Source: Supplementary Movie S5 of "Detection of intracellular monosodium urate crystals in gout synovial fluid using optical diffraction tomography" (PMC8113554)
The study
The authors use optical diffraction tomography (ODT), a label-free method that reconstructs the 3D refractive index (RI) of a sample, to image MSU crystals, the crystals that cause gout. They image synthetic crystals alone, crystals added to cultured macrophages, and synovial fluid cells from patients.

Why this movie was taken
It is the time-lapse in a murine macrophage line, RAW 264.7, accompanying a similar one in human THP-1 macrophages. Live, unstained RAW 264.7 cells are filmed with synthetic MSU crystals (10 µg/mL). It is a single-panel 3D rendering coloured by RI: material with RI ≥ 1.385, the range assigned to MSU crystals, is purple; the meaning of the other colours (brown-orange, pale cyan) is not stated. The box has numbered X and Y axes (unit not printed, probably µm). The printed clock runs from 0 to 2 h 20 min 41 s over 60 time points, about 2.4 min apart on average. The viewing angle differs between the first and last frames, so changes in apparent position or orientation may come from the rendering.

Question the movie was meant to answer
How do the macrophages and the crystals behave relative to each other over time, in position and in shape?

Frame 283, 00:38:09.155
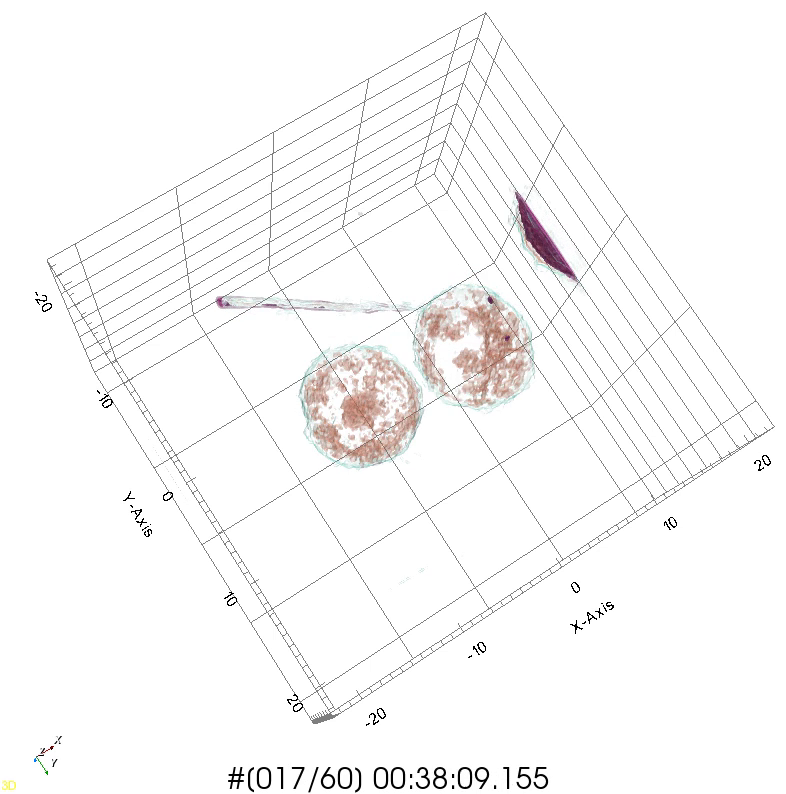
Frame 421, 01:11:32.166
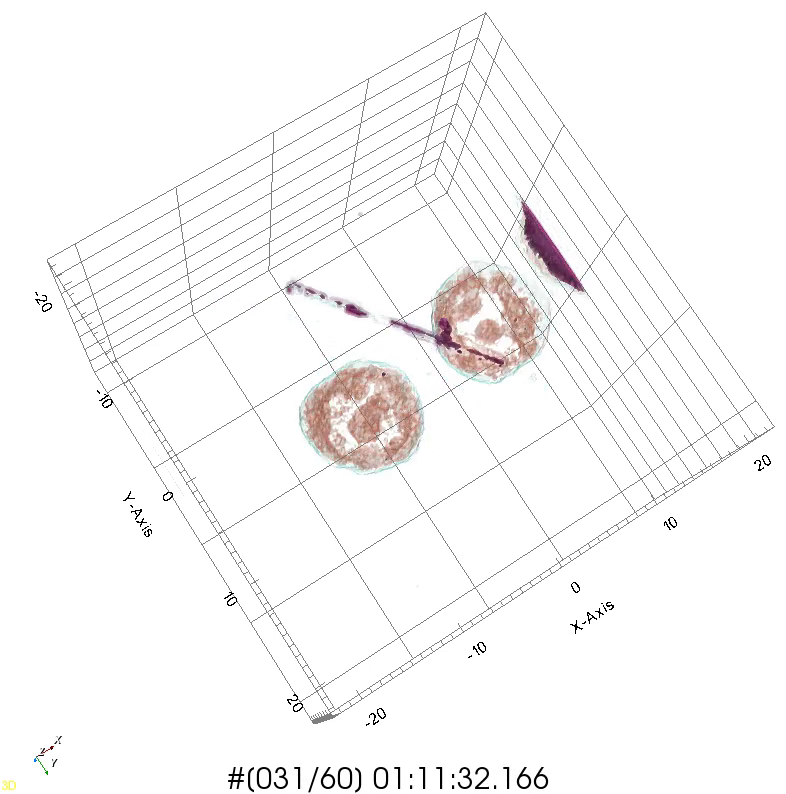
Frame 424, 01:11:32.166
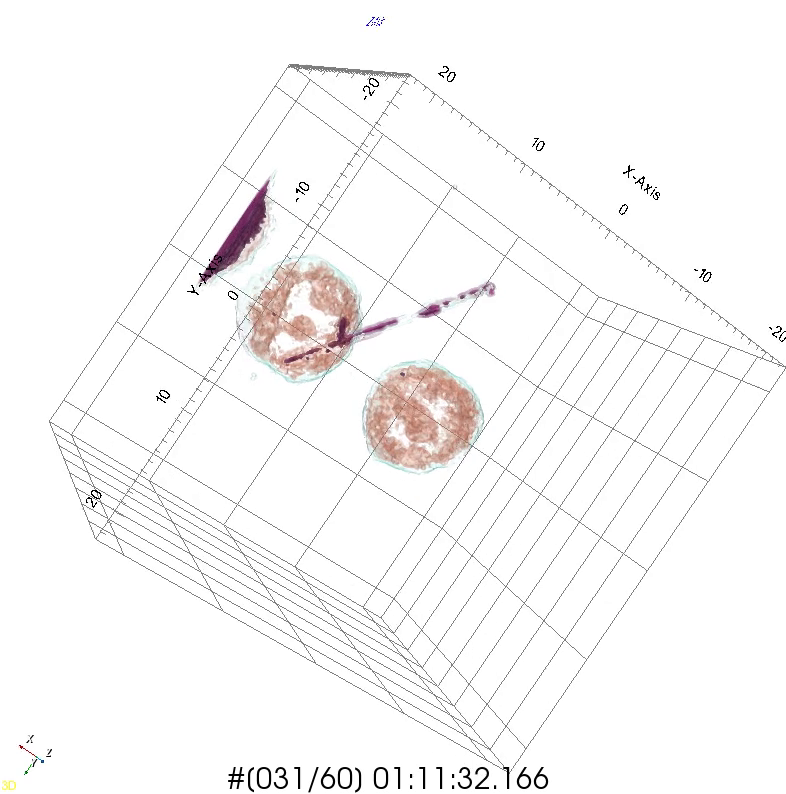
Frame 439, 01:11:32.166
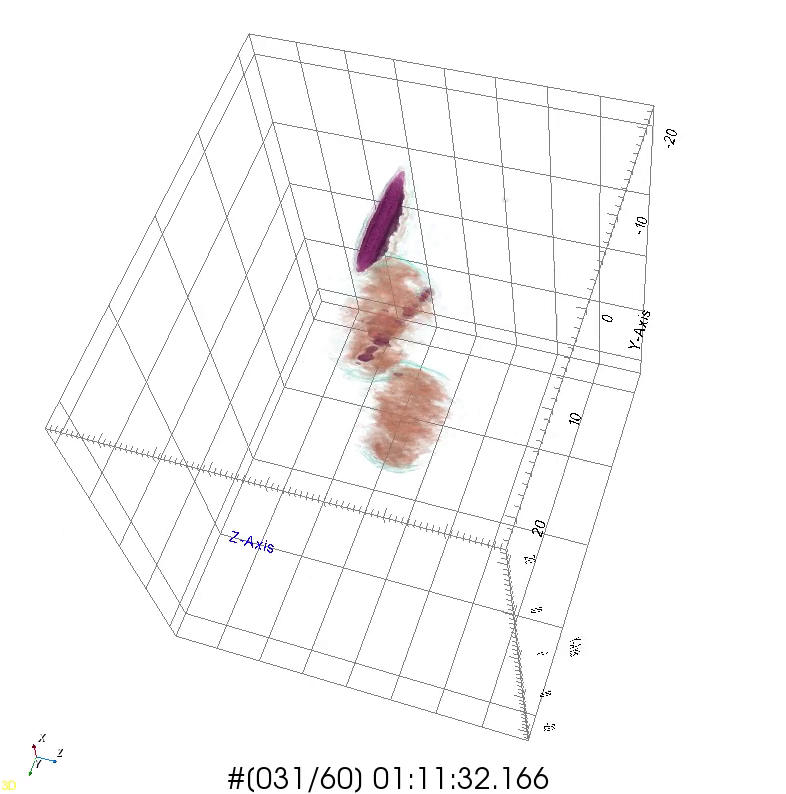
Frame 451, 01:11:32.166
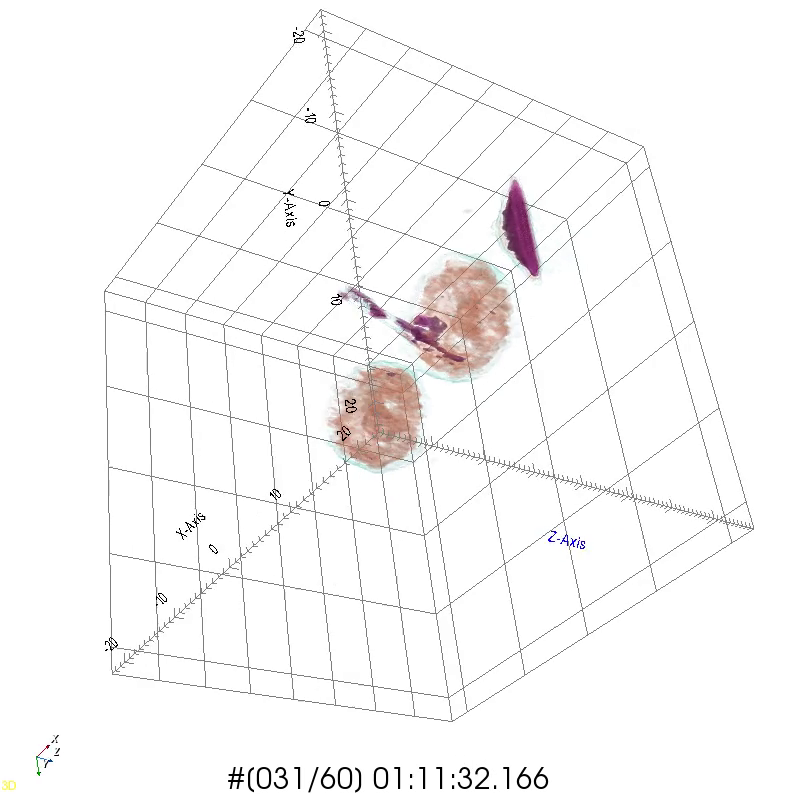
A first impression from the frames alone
A dense particle appears to travel round the cell margin in one direction, about 200° in some 43 min, and ends at the needle contact site. Seen: in sheets taken from a nearly constant view, the most prominent dense spot lies on the side away from the needle at about 28 min. It is then successively further round at about 36, 43 and 50 min, juts from the needle-facing quadrant at 64 min, and is replaced by a clump where the needle crosses the margin at 1 h 11 min. My rough angular estimate is 4 to 5° per min in one sense. The pale, probably nuclear zone and the denser cytoplasm on the opposite side do not seem to turn by that much, which argues against simple whole-cell rotation. Inference: a surface-bound particle may be carried by cortical or membrane flow toward a site where another crystal is already bound, as if the contact were a sink for cortical flow. The notes describe a particle skirting the margin but not a consistent direction or a shared endpoint. Identity is uncertain because two spots are present at about 36 to 38 min and the spot is tiny at 57 min.

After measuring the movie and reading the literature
Dense speck creeps around a macrophage's edge
In one mouse macrophage, one small dense speck appeared to creep about 115 degrees around the cell edge in 43 minutes, but it flickers in and out of view, its last step to the long crystal was not seen, and nothing shows that it was drawn there.

The tests that would settle this cannot be run on the movie: 3D tracking, blind linking of spots, a rotation control in the neighbouring cell (tried and failed), and an actin marker or inhibitor. What follows is one cell seen in projection.

The first reader proposed that one dense particle was swept about 200° around a macrophage's margin to a site where a needle crystal was bound. The view is fixed and each time point is a held still, so the camera is not the cause. Dense material does move round the margin. But two spots are present from 24 min. The prominent spot at 28-31 min is the trailing one, and the spot seen from 43 min best continues the leading one. Tracked separately, the leader goes from 23° to 136°, net 114 ± 6° in 43 min, with 12 of 16 steps forward; automatic centres give the same total. The trailing spot advances 31 ± 9° and is lost. The 200° figure needs a swap of spots and a final 49° step, with nothing visible at t30.

The cell interior also turns in the same sense, about 31° stepwise and 34-50° directly to t28, but a direct comparison to t31 gives only 6° for the whole cell, so this is uncertain. The leader exceeds the texture. The trailing spot does not: 31 ± 9° against 26°. A margin that outruns the interior therefore rests on one spot.

The sink idea is not supported. The spot was last seen at 136-145°, close to where the needle had touched earlier (132-148°) and not where it later entered (about 193°). At t22-t30 the needle lay along the gap between cells, and its end may have grazed the tracked cell, 65-85° further round than the spot. It lay across the cell only at t31. Dense material is often beside the needle afterwards, so the two may have met, or the clump may be part of the needle. Neither is proved.

Identity is weak. The spot's area swings from 0 to 98 pixels, and a cell the paper presents without crystals has purple spots, so organelles such as lipid droplets remain possible. The one other time-lapse showed no clear circuit by eye.

The source text read, the supplement and Figs 2 and S2 do not report this. The nearest paper opened, on Caco-2 cells, already describes one-way circulation with moving surface beads. What remains is one unreplicated macrophage, with cause untested.

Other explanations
1. Different flickering objects above the threshold read as one particle (about 30% for the 114° path; the full 200° path does involve two spots and an unseen step). FOR: area 0-98 px between 2.4 min steps; other spots come and go; Fig. 2b, a cell presented without crystals, has purple spots, so RI ≥ 1.385 is not crystal-specific; the edge body itself varies from 321 to 1531 px, partly because it is cut by the field edge. AGAINST: 17 positions with residual SD 8.5°, though linked by hand.

2. Rigid whole-cell rotation (about 5%). FOR: same sense; the trailing spot (31 ± 9°) matches the texture (26°) over t11-t18. AGAINST: leader 114° against about 30-50°.

3. Flow to a sink at the needle (about 7%). FOR: dense material beside the needle from t31; possible grazing contact at t26-t29. AGAINST: 65-85° separation then; unseen last step; shared direction of both spots and the texture.

4. Camera or rendering effect (about 3%). AGAINST: static view, angles taken about the cell centre. The fixed 2D projection still hides depth.

5. Endpoint only: the t31 clump is a bulge of the needle (about 40%). FOR: a second lump on the needle outside the cell. AGAINST: a separate rounded body beside the needle in later frames.

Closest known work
Nearest: PMC12387757 (opened at passages). Isolated Caco-2 cells: nucleus and cytoplasm circulate one way at about 50°/h, dorsal beads turn too, angular velocity is higher at the actomyosin ring; actin and myosin II responsible. Same: slow one-way turning, texture here about 40-70°/h, one spot about 170°/h. Differs: epithelial, many cells, perturbed, no crystals. What is left as new: only the cell type (one macrophage with crystals), unreplicated.

PMC5719076 (opened at passages): phagosome transport in macrophages; small phagosomes move in both directions with actin-based motility, large ones go to the nucleus. Differs: radial.

PMC9512794 (opened at passages): phagosome motion in RAW 264.7, centripetal along microtubules. Same line; no circuit of the margin in the passages read.

PMC6004010 (abstract only): 3D bead trajectory in a HeLa cell by ODT.

PMC12727127 (abstract only): lipid droplet tracking by holotomography; relevant to the organelle rival.

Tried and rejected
Brown-mask segmentation gave wrong centres. A disk fit hit its radius limit. One ring-fit run returned nothing. The ring fit worked for most frames and was refined by hand for t11-t31. The texture control on the neighbouring cell failed (long-lag correlations 0.55-0.68; angles from -46 to 177°). The needle fit fails at t1, t2, t5 and is cut at x = 430. A pre-t11 track was not joined because specks appear and vanish at t5-t10. After t31 the spot was followed by eye only. Withdrawn from my first draft: that the needle was clearly away from the tracked cell at t22-t30, and that the margin as a whole outruns the interior.

